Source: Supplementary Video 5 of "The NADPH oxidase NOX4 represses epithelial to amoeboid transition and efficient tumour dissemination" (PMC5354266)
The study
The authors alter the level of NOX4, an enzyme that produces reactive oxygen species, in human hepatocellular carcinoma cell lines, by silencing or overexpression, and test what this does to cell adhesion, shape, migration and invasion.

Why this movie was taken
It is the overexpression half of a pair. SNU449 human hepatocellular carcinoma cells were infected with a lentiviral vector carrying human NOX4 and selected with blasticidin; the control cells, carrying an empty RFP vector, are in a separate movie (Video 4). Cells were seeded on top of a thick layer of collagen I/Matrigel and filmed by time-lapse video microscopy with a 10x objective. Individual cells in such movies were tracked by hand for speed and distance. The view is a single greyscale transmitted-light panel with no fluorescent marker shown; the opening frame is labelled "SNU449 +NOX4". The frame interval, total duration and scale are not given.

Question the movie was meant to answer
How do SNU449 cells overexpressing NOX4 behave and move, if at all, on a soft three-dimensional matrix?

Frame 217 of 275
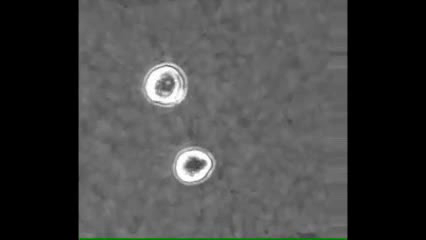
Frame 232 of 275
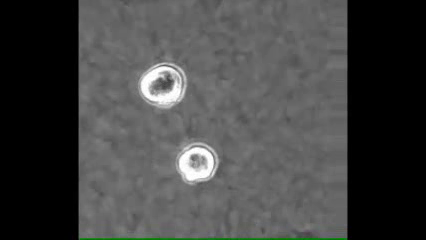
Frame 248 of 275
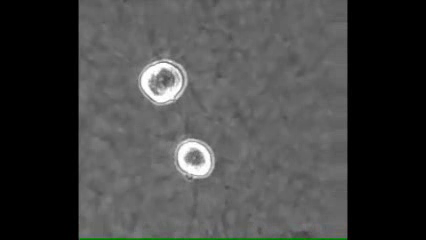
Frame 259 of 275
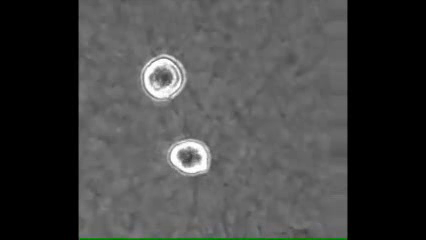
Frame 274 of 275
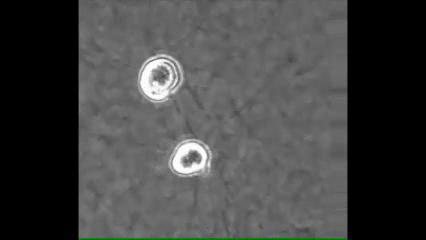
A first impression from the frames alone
The travelling knob may be the second of two bulge passes with the same handedness. Seen: a corner and bump sit on the outer-left flank at 227-235, narrow to a knob near the outer pole at 242, and leave a bead there at 248. A blunt corner is then present on the outer-right flank at 250-259. A new knob is at the outer pole at 266 and on the outer-right flank by 274. The notes treat the 250-259 corner as an unrelated new site, but the order of positions is the same in both episodes, so the final move may repeat an earlier one. Known: circulating blebs ('circus movements') occur in some weakly attached rounded cells, where cortex re-forms on one side of the bleb while membrane keeps detaching on the other. Inference: the lower cell may enter a circus-bleb mode with a preferred direction late in the movie. This would be an unproductive form of cortical motility that moves membrane and not the cell.

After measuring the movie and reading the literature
A bump's repeat lap is not real
In one of two filmed liver cancer cells, a small bump slides about a sixth of the way round the edge late in the movie, but this happens only once; the supposed earlier lap is two separate bumps that each stay near their place.

A circus bleb is a membrane bulge that runs round a rounded cell because its cortex re-forms on one side while membrane peels away on the other. The first reader proposed two same-handed passes on the lower NOX4-overexpressing cell. The mechanism cannot be tested here: there is no membrane, actin or myosin marker. The geometry can.

One of the two proposed passes is absent. After removing duplicate frames, enlarging the cell and unwrapping its edge, the broad lower-left bump narrows to a knob but makes no forward progress between 226 and 249. With four thresholds and shifted centres, its median position goes from 252 to 232 degrees, slightly backwards. A low right-hand corner at about 304-320 degrees is present alongside it, clear at 237, 240 and 249 but marginal at 243-247, and the edge between them never bulges. They are two sites, not one moving bump.

After 249 a low bump on the lower left creeps to 256 degrees by 262. The late knob arises there at 264 and then moves about 60 degrees in five images, to 320. This second episode is real, and may be the continuation of the first bump site rather than a fresh lap.

The reader's refuting test was turning contents. The interior does turn the same way, 34-41 degrees using all of it and 20-24 using the half away from the knob. The neighbour's values scatter widely, and the left-flank mark moved only about 10 degrees under jitter. So turning explains part of the move, perhaps less than half; an excess of 20-50 degrees remains.

That excess may be one sliding bleb, successive new blebs, or loose material. Plotted distances and speeds imply about 286 minutes of tracking, hence about 2.9 minutes per image if the movie covers it, which is inferred. Blebs last 1-2 minutes, so identity between images is not secure.

Handedness is not established. Four of the five best fast tracks in this cell are counter-clockwise and the top one barely exceeds its null, which favours the reader; but the sense is mixed in the three control cells, none of whose tracks beats its jitter null. Movies 1-3 were only glanced at.

The source paper counts blebs in fixed cells and tracks migration; I found no moving bumps in its text or in Figs 4 and 5. Supplementary figure images could not be opened. Travelling cortical waves on rounded cells are known.

Verdict: no repeated circuit. One late bump displacement in 1 of 2 cells remains, of uncertain cause.

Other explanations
1) Two same-handed circus-bleb passes: 1 of 2 claimed passes is absent. For: 4 of the 5 best fast tracks in the lower cell are CCW. Against: coexisting sites, no crossing. 0.05.
2) One short circus-like slip at 264-275: for, 20-50 deg excess over cell turning and robust knob positions after 264; against, one event, no cortex or membrane marker. 0.35.
3) A succession of new blebs: for, bleb life shorter than the inferred image step. Not testable here. 0.3.
4) Whole-cell turning alone: against, the knob outruns contents and the left-flank mark moved only 10 deg under jitter. 0.1.
5) Shed or loose material dragged round: the knob is diffuse at 270-275. Not testable. 0.2.
6) Stage drift: rejected, background moved less than 2 px over 264-275. Duplicate frames removed.

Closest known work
Nearest opened: PMC8982894 (keyword passages): periodic cortical contraction waves travel around rounded mouse blastomeres; same = deformation running round a rounded cell; differs = repeated every 80-150 s, not one knob. PMC12148041 (keyword passages): 86% of 342 actin waves travel over swimming Drosophila fat body cells, and they move the cell; here there are few images and no actin marker. PMC4632591 (opened): bleb timing. PMC9337749, PMC3863412, PMC11378911 (opened by keyword): no circus passage found. PMC12387757 (abstract opening only): clockwise nuclear rotation in isolated carcinoma-line cells. Circus movement of blebs is established knowledge; a bare term search returned no cell paper. Nothing firm is left as new.

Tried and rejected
Against my reading: (a) 4 of 5 top fast tracks in the lower cell are CCW; the best (262-275, score 5.84) just exceeds its jitter null (5.74) and 186-198 (4.79) exceeds the permutation null (4.29) only. (b) The upper cell's 198-210 CCW track (3.66) just exceeds its jitter null (3.64). Sense counts among top tracks: lower 4 CCW/1 CW, upper 3/2, control 1/4, 3/2, 2/3; most are below null. (c) A check weakened the co-turning claim and my left-flank mark. (d) The corner is marginal at 243-247. (e) The six-image search is longer than the knob's five-image travel, so it could not test it well.
Discarded: outer-fringe kymograph dominated by fixed background; opened-mask knob angles unstable outside threshold 140; first crop missed the cell. Whole-movie turning depends on the radius chosen and runs clockwise earlier; from 198 to 275 four settings give +184 to +268 deg in the lower cell against -28 to +12 in the upper, but given the upper-cell noise in a check this is a lead only. A CCW corner succession in the upper cell at 216-235 was suspected by eye, unconfirmed.

